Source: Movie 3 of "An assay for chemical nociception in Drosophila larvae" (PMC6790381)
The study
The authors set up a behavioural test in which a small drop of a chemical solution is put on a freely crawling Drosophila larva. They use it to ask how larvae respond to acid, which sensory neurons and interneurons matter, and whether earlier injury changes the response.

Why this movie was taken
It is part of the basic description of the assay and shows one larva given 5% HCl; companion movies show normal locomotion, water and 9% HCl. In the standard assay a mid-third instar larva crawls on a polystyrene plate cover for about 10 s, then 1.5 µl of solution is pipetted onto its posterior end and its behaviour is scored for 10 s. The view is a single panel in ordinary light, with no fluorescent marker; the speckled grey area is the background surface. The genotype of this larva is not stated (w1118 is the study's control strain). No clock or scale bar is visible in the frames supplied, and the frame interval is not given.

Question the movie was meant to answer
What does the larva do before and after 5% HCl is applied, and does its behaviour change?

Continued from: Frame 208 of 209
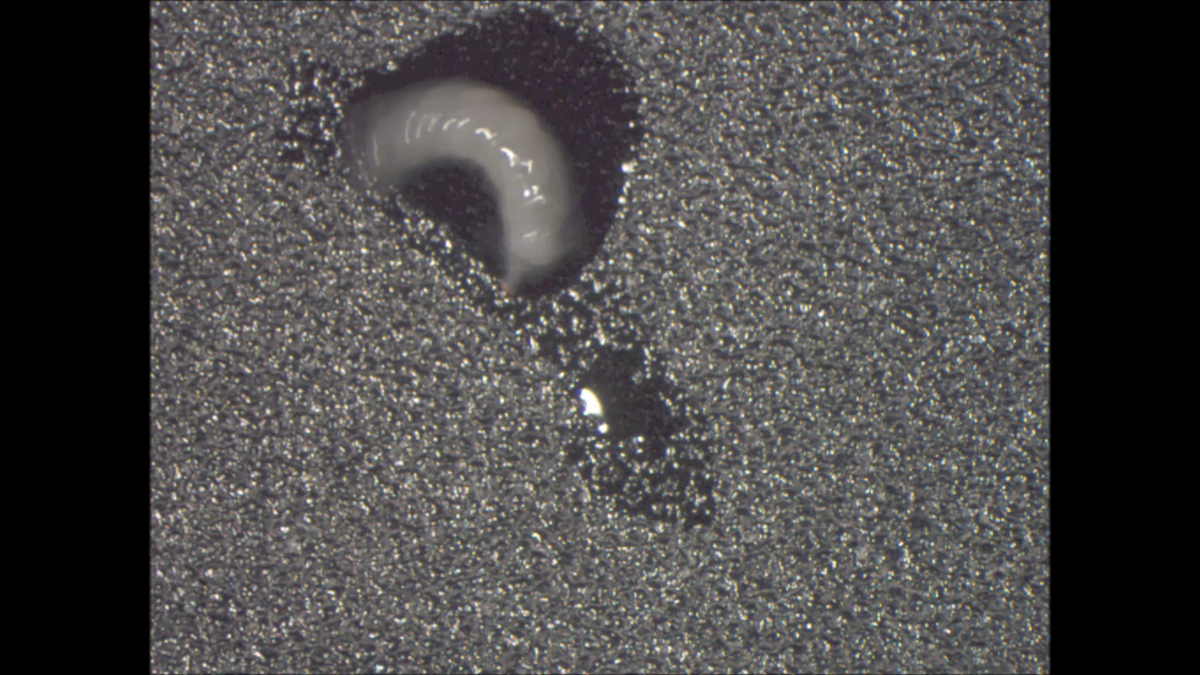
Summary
A Drosophila larva moves by contracting body-wall muscles around a fluid-filled body, under motor circuits in the cord. In other work, class IV nociceptors can switch those circuits from crawling to a corkscrew escape roll. No clock is shown, so times are frame numbers.

The larva crawls forward with its dorsal tracheal trunks uppermost (1–27). Acid reaches the tail by frame 45 and surrounds the body by frame 50, probably by capillarity. The front then retracts, stretches and retracts again while the tail stays nearly anchored (50–118), so no clear crawling stride is completed. From about frame 137 the behaviour changes abruptly. The whole body bends into a C (142), and the trunks turn outward and out of sight. The paired trunks return twice, at about 161 and 192, each time passing from the top of the body to the convex flank, while the C tightens and opens repeatedly. The larva has therefore probably made two full rolls in one direction and begun a third. It gains about one and a half body widths sideways, loses it in a fast throw back (200–208), and is still in acid when the movie ends.

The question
Behaviour clearly changes. Before acid, the larva crawls forward with modest bending (1–27). After wetting (45–50), it first makes head extensions and withdrawals without a roll (56–118), then vigorous C-bending and rolling (137–208). The rolling is shown by the trunks as a natural marker: dorsal side up at 136, hidden by 150, back on top at 161, hidden by 174, and back again by 192, always sliding outward. Fast, blurred frames leave a small chance of rocking. In the companion water movie, one larva is wetted in the same way, stays put for a while, then crawls out of the drop without a C-bend or roll. Rolling is thus better explained by acid than by wetting, though that is one animal per condition. The neurons can't be identified here; in other work, proton-gated Ppk channels in class IV neurons are needed for acid rolling (PMC9626565).

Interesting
First, vigorous escape begins about 90 frames after wetting. Protons may need time to cross the cuticle, or cord circuits may integrate input up to a threshold. The companion 9% HCl larva bends into a strong C about 50 frames after wetting, which fits a dose effect if the movies share a frame rate, but two animals can't show it. Varying acid concentration while imaging calcium in class IV neurons, with cuticle permeability measured by dye, would separate these.

Second, the bend stays concave toward the original left through every turn. A continuing roll predicts this: as the body rotates, new muscles must take over on the inner curve, as imaged in other larvae (PMC13615696). What chose the direction is unknown; uneven acid contact or posture is a guess. Applying acid to either flank of many larvae would test it.

Third, rolling moves this larva poorly. Two rolls without slip would carry it several body widths, yet it gains about one and a half and loses them. The 9% larva travels about four body widths toward its convex side. Slipping and surface tension on the wet plate are likely, but the mechanism is not shown; varied surfaces and drop sizes would test it. The anchored tail before rolling also occurs in water, so it need not reflect acid.

